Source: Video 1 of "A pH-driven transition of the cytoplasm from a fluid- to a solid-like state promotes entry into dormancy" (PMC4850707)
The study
The authors follow organelles and foreign tracer particles inside living cells, mainly budding yeast (Saccharomyces cerevisiae), and compare growing cells with cells under other conditions, to learn about the physical properties of the cytoplasm.

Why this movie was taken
It introduces the tracer. Organelles are often attached to membranes or actively transported, and yeast are too small to inject with beads, so the cells make their own foreign probe: the viral capsid protein µNS fused to GFP, which forms particles. Green is GFP-µNS fluorescence; grey is the bright-field reference image showing the cells. The two are merged in a single panel. In the paper, particle brightness serves as a proxy for particle size. No drug or starvation treatment is named for this movie; the cells are probably untreated, but this is not stated outright. The printed clock runs from 0 to 600 s over 121 frames, about 5 s apart. No scale bar is shown.

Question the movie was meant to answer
How do GFP-µNS particles behave within yeast cells over ten minutes, and do particles differ from one another?

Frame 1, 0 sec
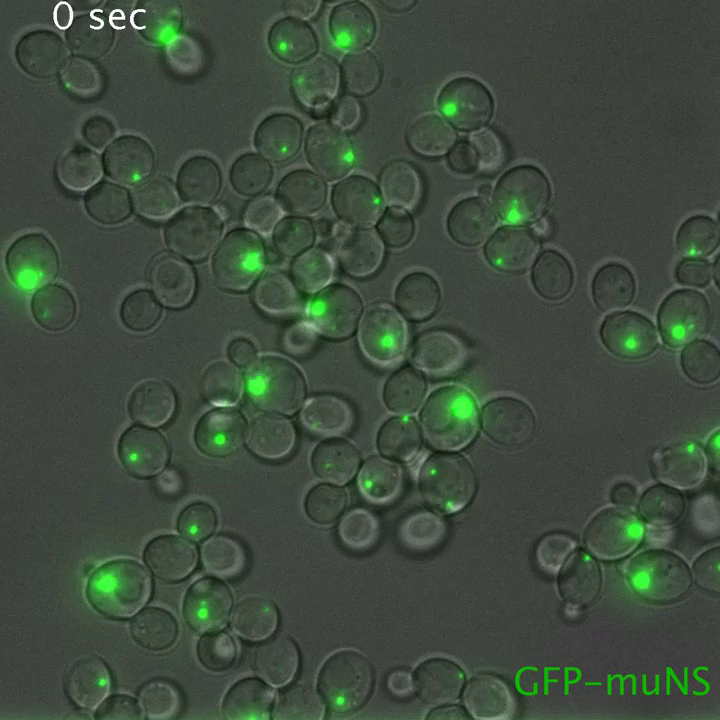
These budding yeast are building their own foreign probe: GFP-µNS, a reovirus nonstructural protein that in other work forms compact globular bodies even when expressed alone, much as it does when it founds viral factories in infected cells [PMC6466366]. Yeast has no known motor for it, so a particle should be jostled mainly by its surroundings, a cytoplasm packed with ribosomes and other macromolecules, stirred by metabolic activity and partly occupied by vacuole, nucleus and other organelles. How far each particle wanders should therefore report how freely that cytoplasm lets objects of its size pass; related µNS tracers are reported at roughly 50 to 150 nm [PMC9996311].

At the start, assembly has already happened. Many cells carry one dominant GFP-µNS focus, some hold two or more, and others show only faint specks or none in focus, which probably reflects uneven expression. Brightness, the proxy for size, varies greatly, from pinpoint foci to intense bodies whose glare exaggerates their true width. A single large body per cell would fit subunits adding to, or particles merging into, an existing one. Many foci lie near the cell edge, perhaps because the vacuole fills much of the interior. Small buds on several mothers suggest a dividing population, but one frame cannot show growth or particle mobility.

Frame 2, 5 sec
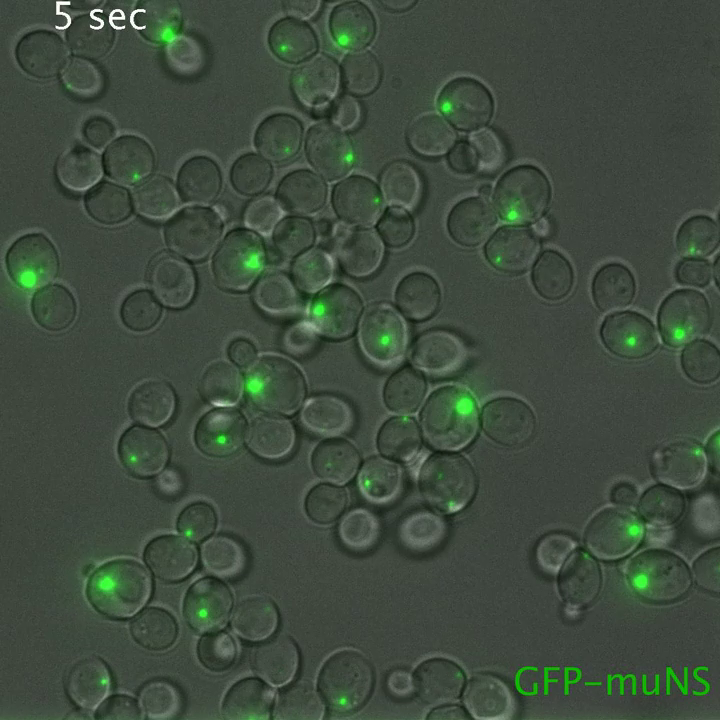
Within five seconds, the cytoplasm already lets some GFP-µNS particles move. The focus in one small cell shifts toward the border with its neighbour, another in a large cell moves closer to the cell edge, and the small focus in a cell near the edge of the group also shifts. The cell outlines stay put and the particles move in different directions, so this is motion within cells rather than drift of the sample. Such short, uncoordinated steps fit random jostling, probably thermal motion plus metabolic stirring, but one interval cannot exclude directed transport.

Many other particles, including several of the brightest, barely leave their places, though some bright ones also shift slightly, so a size dependence is not yet established. Nearly every focus dims together, by about a third in the unsaturated ones, while the space between cells becomes slightly brighter. Neither disassembly nor bleaching would do both at once, so this is probably a change in exposure or display. Brightness should therefore be compared between particles within a frame. A faint second focus in one large cell is nearly lost, perhaps only because of this dimming or by moving out of focus.

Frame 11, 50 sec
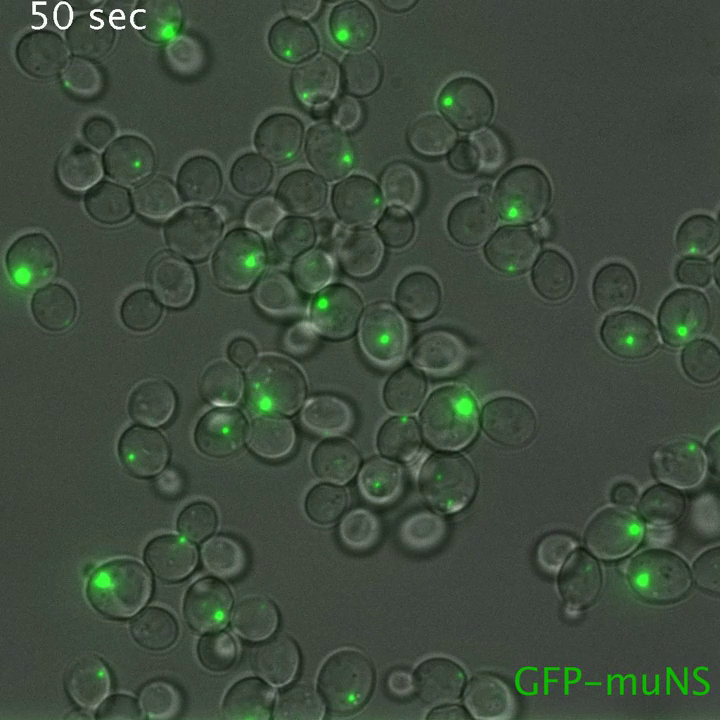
The cytoplasm lets GFP-µNS particles wander in irregular steps, and even a large one can travel. In the large cell with a small bud, the very bright body moves about a third of the cell's width toward its neighbours: it shifts by 20 s, hovers until about 40 s, then moves again. In the cell just below, a dimmer focus goes out by 30 s and partly returns. Such pauses and reversals fit jostling in a crowded, metabolically stirred medium better than steady transport, though the bright body might also be carried by a shifting vacuole or other organelle.

Several small foci have also moved far within their cells, while other very bright bodies hardly leave their places. Size therefore probably slows particles, but local surroundings seem to matter too. The focus near the border of one small cell reaches the junction by 20 s and stays; if that is a bud neck, which is unproven, the narrow opening may be confining it.

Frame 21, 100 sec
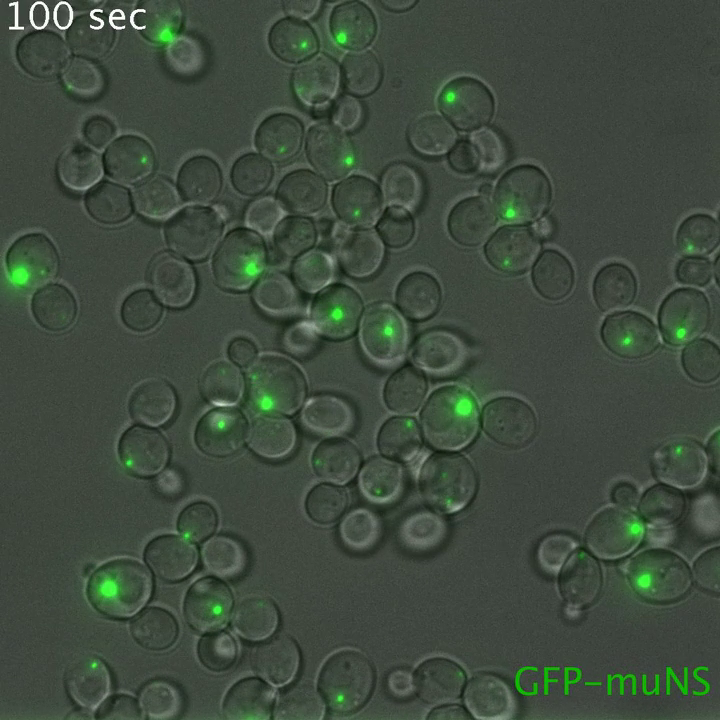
The cytoplasm keeps letting particles explore, and the contrast between particles is becoming clearer. Several small GFP-µNS foci cross much of their cells: one near the middle of the cluster leaves the side of its cell for the opposite part of the lower edge, about half a cell width, in uneven steps that are mostly late. Faint specks elsewhere dim or appear, probably by moving through the focal plane.

Most of the brightest bodies hover, including the one that travelled earlier in the large budded cell. Two exceptions move inward: one reaches the middle of its cell by 100 s, changing direction on the way, while the other shifts mainly before 65 s and then nearly stops. These particles are therefore not fixed at the cell edge, though they could be passing above or below a vacuole, or be pushed by one.

This supports size-dependent hindrance, with variation from cell to cell. The focus at the possible bud neck moves only slightly and stays at the junction, so local confinement remains plausible.

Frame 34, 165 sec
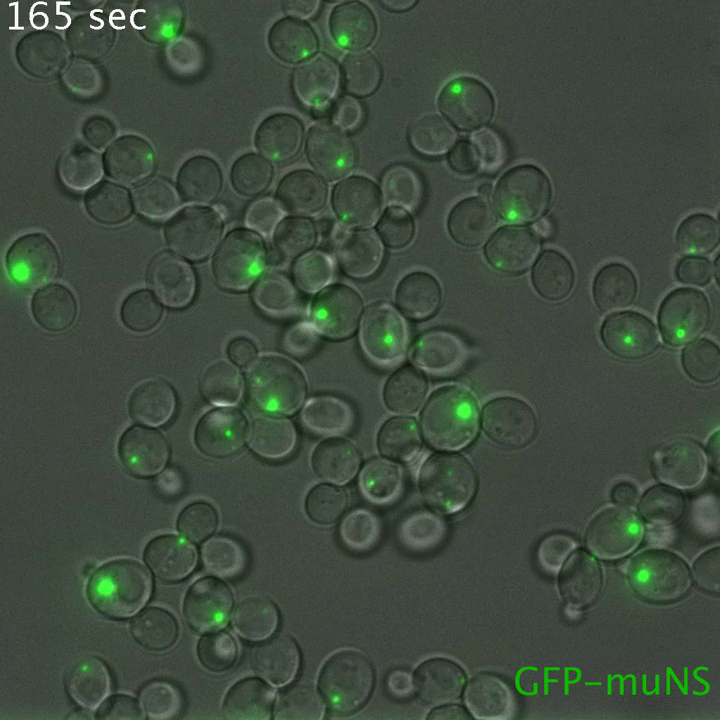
The cytoplasm hinders the GFP-µNS particles unevenly: most of the largest bodies only hover, while many smaller foci still roam. One bright body that had reached the middle of its cell moves about a quarter of the cell's width toward one side, mostly by 130 s, then nearly stops. In the adjacent oval cell, the particle moves away from its start by 120 s, drifts partly back by 155 s and turns again. Such reversals fit random jostling better than sustained motor transport, although shifting organelles could contribute.

In the cell beside it, a small focus appears by 110 s, probably entering the focal plane because assembly would hardly be so fast, and later reaches the near edge.

The focus at the possible bud neck now lies just on the larger cell's side. If this is a real crossing rather than overlap in projection, the two cells share cytoplasm, which strengthens the neck interpretation and means the opening slows the particle without blocking it.

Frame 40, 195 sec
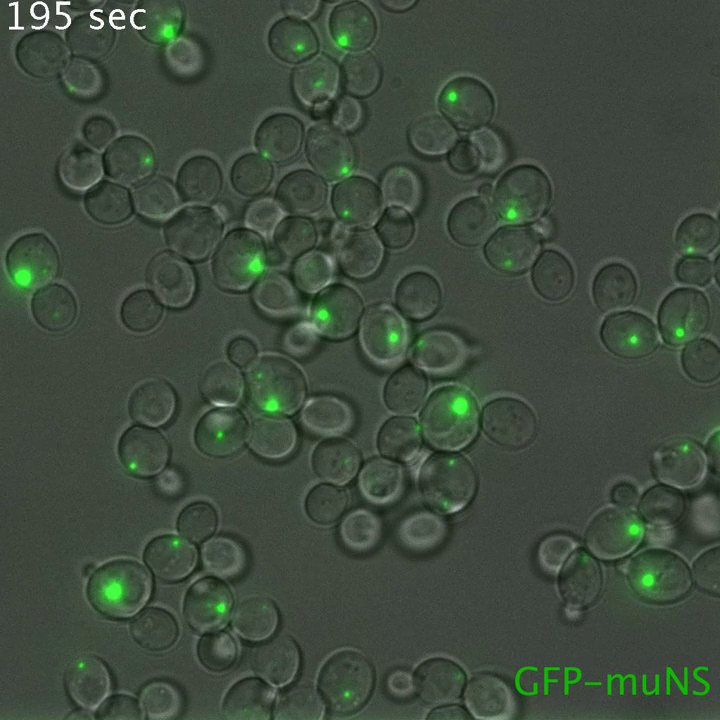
The cytoplasm still permits large GFP-µNS bodies to move, but mostly in small, uneven steps. The brightest one, in the cell with a tiny bud, holds position until about 175 s, then shifts inward by roughly a sixth of the cell's width. In the oval cell, the particle moves toward the upper end by 180 s and partly returns by 195 s, again fitting a random walk through a crowded, stirred medium.

Smaller foci generally travel farther: one faint focus goes from the edge of its cell to the middle. Another vanishes by 175 s, leaving only diffuse signal, probably by leaving the focal plane rather than dissolving.

The focus at the possible bud neck moves away from the junction, inside the larger cell, by about 180 s and stays near that edge. Because it began on the small cell's side, this strengthens the case for a real passage through shared cytoplasm, with the opening delaying it only temporarily; overlap in projection is not fully excluded.

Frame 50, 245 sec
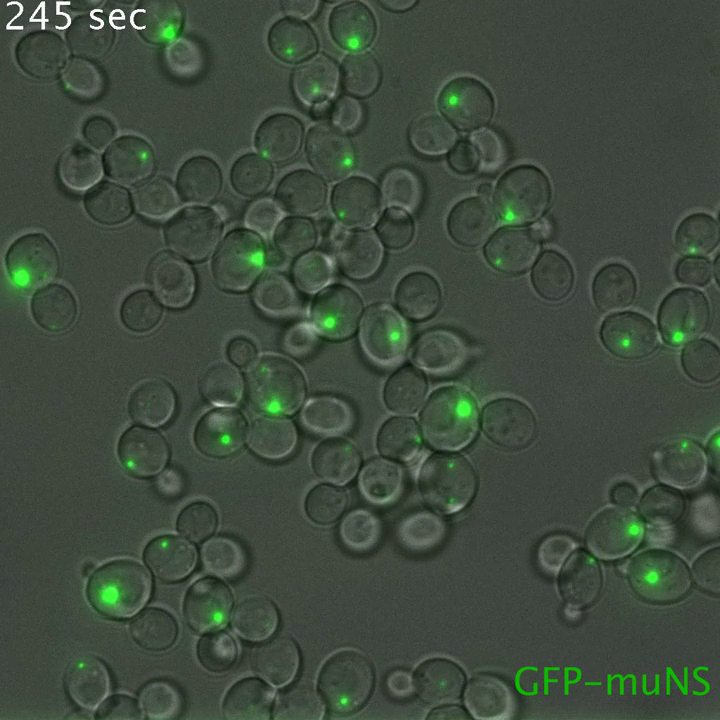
The cytoplasm keeps scattering GFP-µNS particles in uncoordinated steps, and many of these steps go back on themselves. In the oval cell, the bright particle reaches the side edge by about 210 s, then works back inward by 245 s, so contact with the cortex does not trap it. In the bright-focus cell just above it, the body moves inward mainly by 205 s and then hovers, another burst followed by a pause.

In the cell beside the oval one, the small focus that appeared earlier lingers near the edge until about 220 s and is gone by 230 s. Entering and leaving the focal plane explains both changes better than assembly and dissolution. Several smaller or intermediate foci also slide sideways within their cells, while the very brightest bodies make only slight shifts.

This again fits size-dependent hindrance by a crowded, stirred cytoplasm. Moving organelles could still supply some of the pushes, and out-of-plane motion means displacements are underestimated.

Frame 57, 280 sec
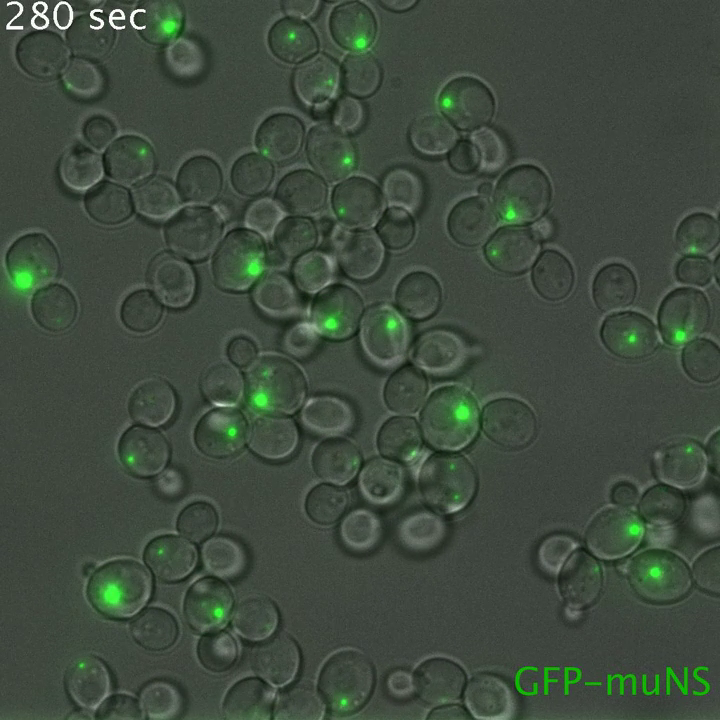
The cytoplasm again lets a few large GFP-µNS bodies give way in bursts while holding others nearly still. In the large cell with a small round neighbour at its upper edge, the bright body sits by the lower edge until about 260 s, then travels roughly a quarter of the cell's width along and away from it. A bright body in another large cell also waits until about 260 s before sliding along the edge. The oval cell's particle does the reverse, stepping toward the upper end by 255 s and then hovering. Pauses like these probably mean temporary confinement by crowded surroundings or organelles, released by local rearrangement, though the cause is not visible.

Smaller foci wander too: one near the top of the cluster moves about a third of its cell's width inward from the edge. Several of the very brightest bodies barely shift. Size therefore probably sets a tendency, while each particle's surroundings decide when it moves.

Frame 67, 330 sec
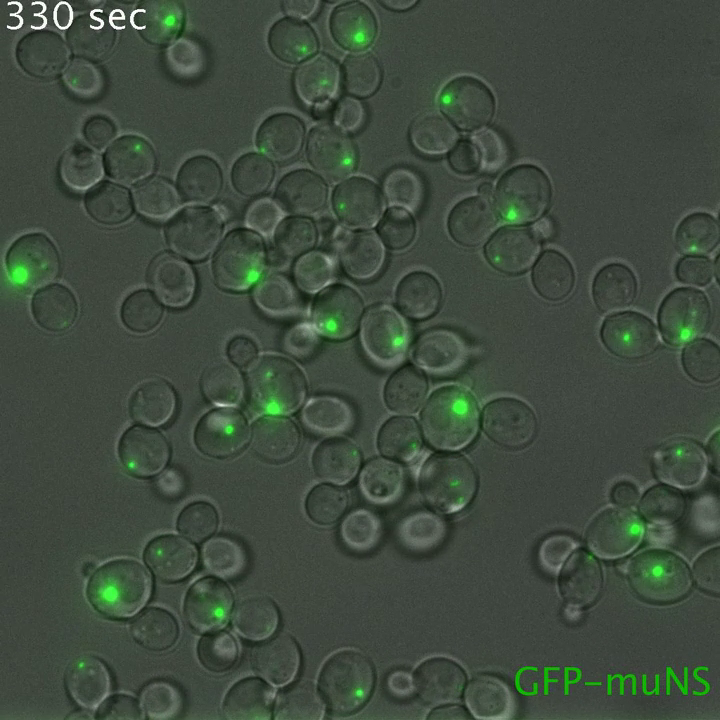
The cytoplasm keeps releasing particles at different moments and often returns them toward where they came from. In the oval cell, the bright GFP-µNS body waits near the upper end until about 295 s, then works roughly a quarter of the cell's length back down to the side edge. In the large cell whose body left the lower edge earlier, that body drifts back to the edge after 295 s. Such back-and-forth paths favour random jostling between temporary obstacles over steady motor transport, though organelle movement could contribute.

A small focus in one cell wanders inward by about a third of the cell's width by 315 s and is nearly back by 330 s, so net displacement understates its mobility. Others move from the cell's middle to its edge, or step along the edge around 310 s. The brightest bodies make only small shifts, which supports size-dependent hindrance, but the two mobile bright bodies show it is not strict.

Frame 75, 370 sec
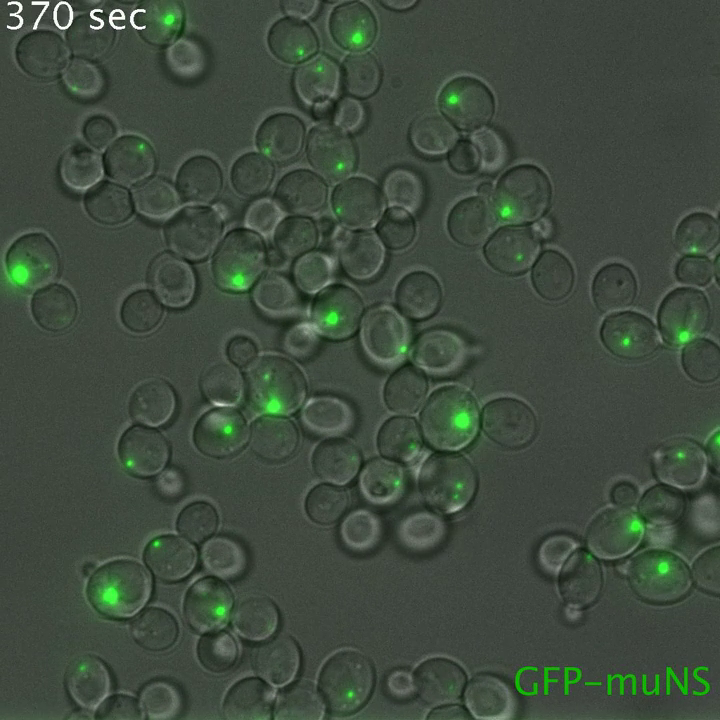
The cytoplasm now lets even one of the largest GFP-µNS bodies give way, though slowly. In the large cell below the oval cell, this very bright body creeps toward the cell's middle by about a fifth of the cell's width, mostly after 355 s. A bright body in another large cell waits until about 345 s, slides along the lower edge within about five seconds, then nearly stops. Large particles are therefore hindered rather than anchored, and probably wait for crowded surroundings or a nearby organelle to rearrange.

A small focus elsewhere crosses about 40% of its cell's width, mainly between 335 and 345 s, then hovers. This contrast still fits size-dependent hindrance.

In the oval cell, the particle follows the edge toward the lower end and looks much smaller and dimmer from about 345 s while other bright foci keep their intensity. It is probably leaving the focal plane rather than disassembling, so brightness is a fair size proxy only while a particle is in focus.

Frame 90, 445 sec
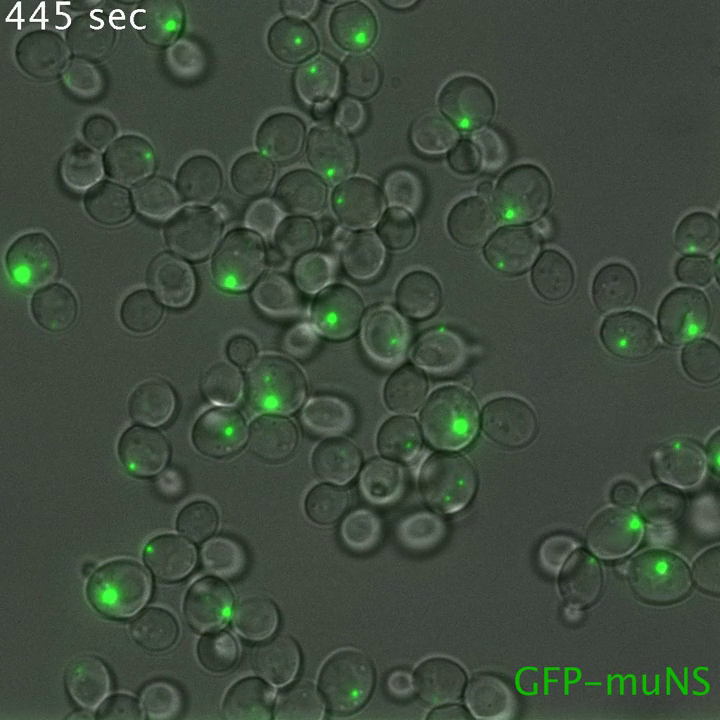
The cytoplasm now lets a fairly bright GFP-µNS particle make a long excursion, at the edge of the group in a large cell beside three smaller neighbours. It drifts by nearly half a cell width to the lower edge, with a brief pause around 395 to 410 s. The movement keeps roughly one direction, so a slow push from a shifting organelle is possible, although a random walk can also produce such a run.

In the oval cell, the dim particle brightens again by about 395 to 410 s, then moves inward and fades. This reversible brightness supports focal-plane motion over disassembly. A speck that appears at the adjacent cell's edge by 410 s probably entered focus too.

Smaller foci still wander and reverse: one reaches its cell's edge by 395 s, moves partly back, then turns again. The brightest bodies make only small shifts, so size-dependent hindrance still holds as a tendency.

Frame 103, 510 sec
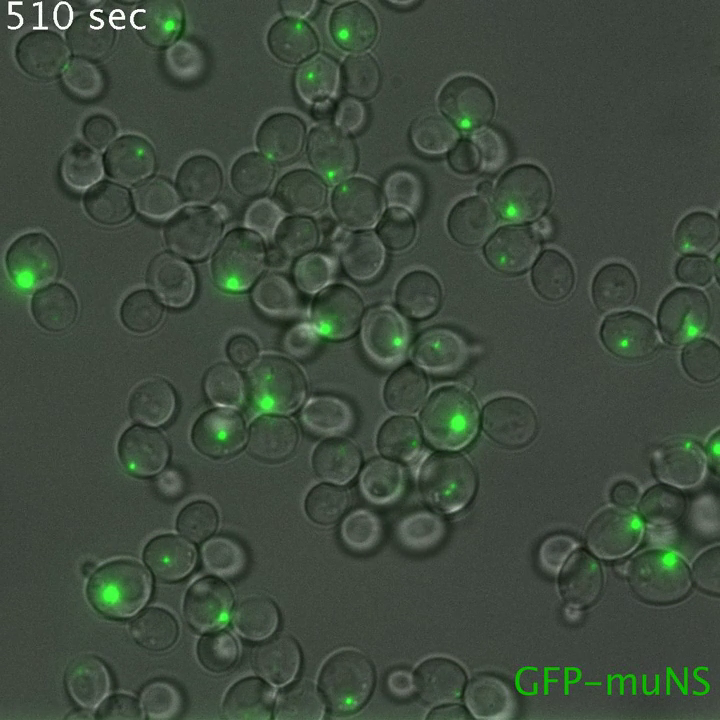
The cytoplasm still lets bright GFP-µNS bodies move, usually in short, interrupted steps. In the cell just above and beside the oval cell, a bright body reaches the lower edge by about 465 to 480 s, then slides along it. The brightest body in a large cell below the oval cell shifts toward one edge by 465 s, is back near its start by 480 s, and drifts partly the same way again by 495 s, as expected for jostling within a confining space. Near the top of the cluster, another bright body crosses about a third of its cell between 455 and 490 s, then hovers, so a large particle can cover as much ground as a small one when its surroundings give way. Other large bodies mostly hover.

Among the smaller particles, an edge focus in another cell moves similarly far inward between 445 and 490 s. The speck beside the oval cell also leaves the edge for the interior by 480 s, so cortical contact does not trap it.

In the oval cell, the particle brightens again between 465 and 480 s, further supporting focal-plane movement over assembly. Size-dependent hindrance remains a tendency, with local crowding or organelles probably adding variation.

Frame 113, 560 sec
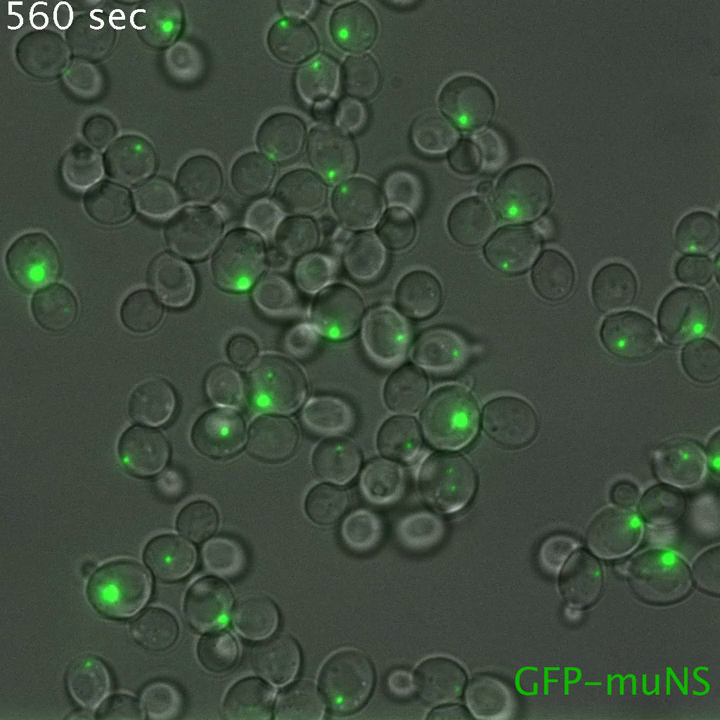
The cytoplasm lets even one of the largest GFP-µNS bodies move. In the pair standing apart from the cluster, the very bright body hovers until about 525 s, then moves inward by roughly a fifth of its cell's width by 545 s and nearly stops. Another bright body waits near the lower edge of its cell, slides along it between 530 and 540 s, then nearly stops. These releases again suggest temporary confinement, perhaps by macromolecular crowding or a nearby organelle.

In the large cell with the small round neighbour at its upper edge, the body inches toward the lower border until about 545 s, then reverses, as jostling would predict.

Smaller foci go farther: the speck beside the oval cell moves about a third of the cell's length toward the far end, mostly late, and one near the top of the cluster shifts a similar fraction of its cell's width. Other large bodies still hover, so size-dependent hindrance remains a tendency.

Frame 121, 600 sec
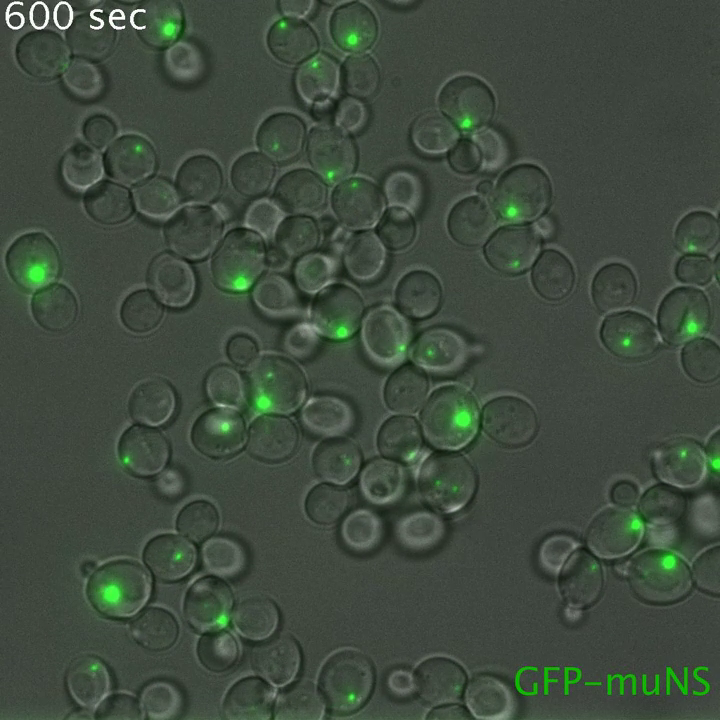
The cytoplasm ends the ten minutes as it began, letting small GFP-µNS particles roam while holding most of the largest nearly still. The speck beside the oval cell reverses its earlier run, moving back inward by about a third of the cell's length, mostly between 585 and 595 s. Another small focus, in a cell at the side of the cluster, wanders inward from the edge, continues sideways by 595 s and then turns partly back. Such reversals argue against sustained motor transport.

In the oval cell, the particle nears the edge, almost vanishes by 580 s and reappears at the edge by 600 s, again more like focal-plane movement than disassembly. The bright body in the cell just above and beside it creeps along that cell's lower edge, whereas several of the very brightest bodies barely shift.

Over the whole movie, then, particles differ clearly in mobility, and brightness predicts it only loosely: across about thirty tracked particles, the typical five-second step falls with brightness at a rank correlation of roughly −0.5 to −0.6. A crowded, stirred cytoplasm that hinders larger objects more probably explains the trend, with local confinement and organelles adding variation; organelle markers and three-dimensional tracking would be needed to separate them.

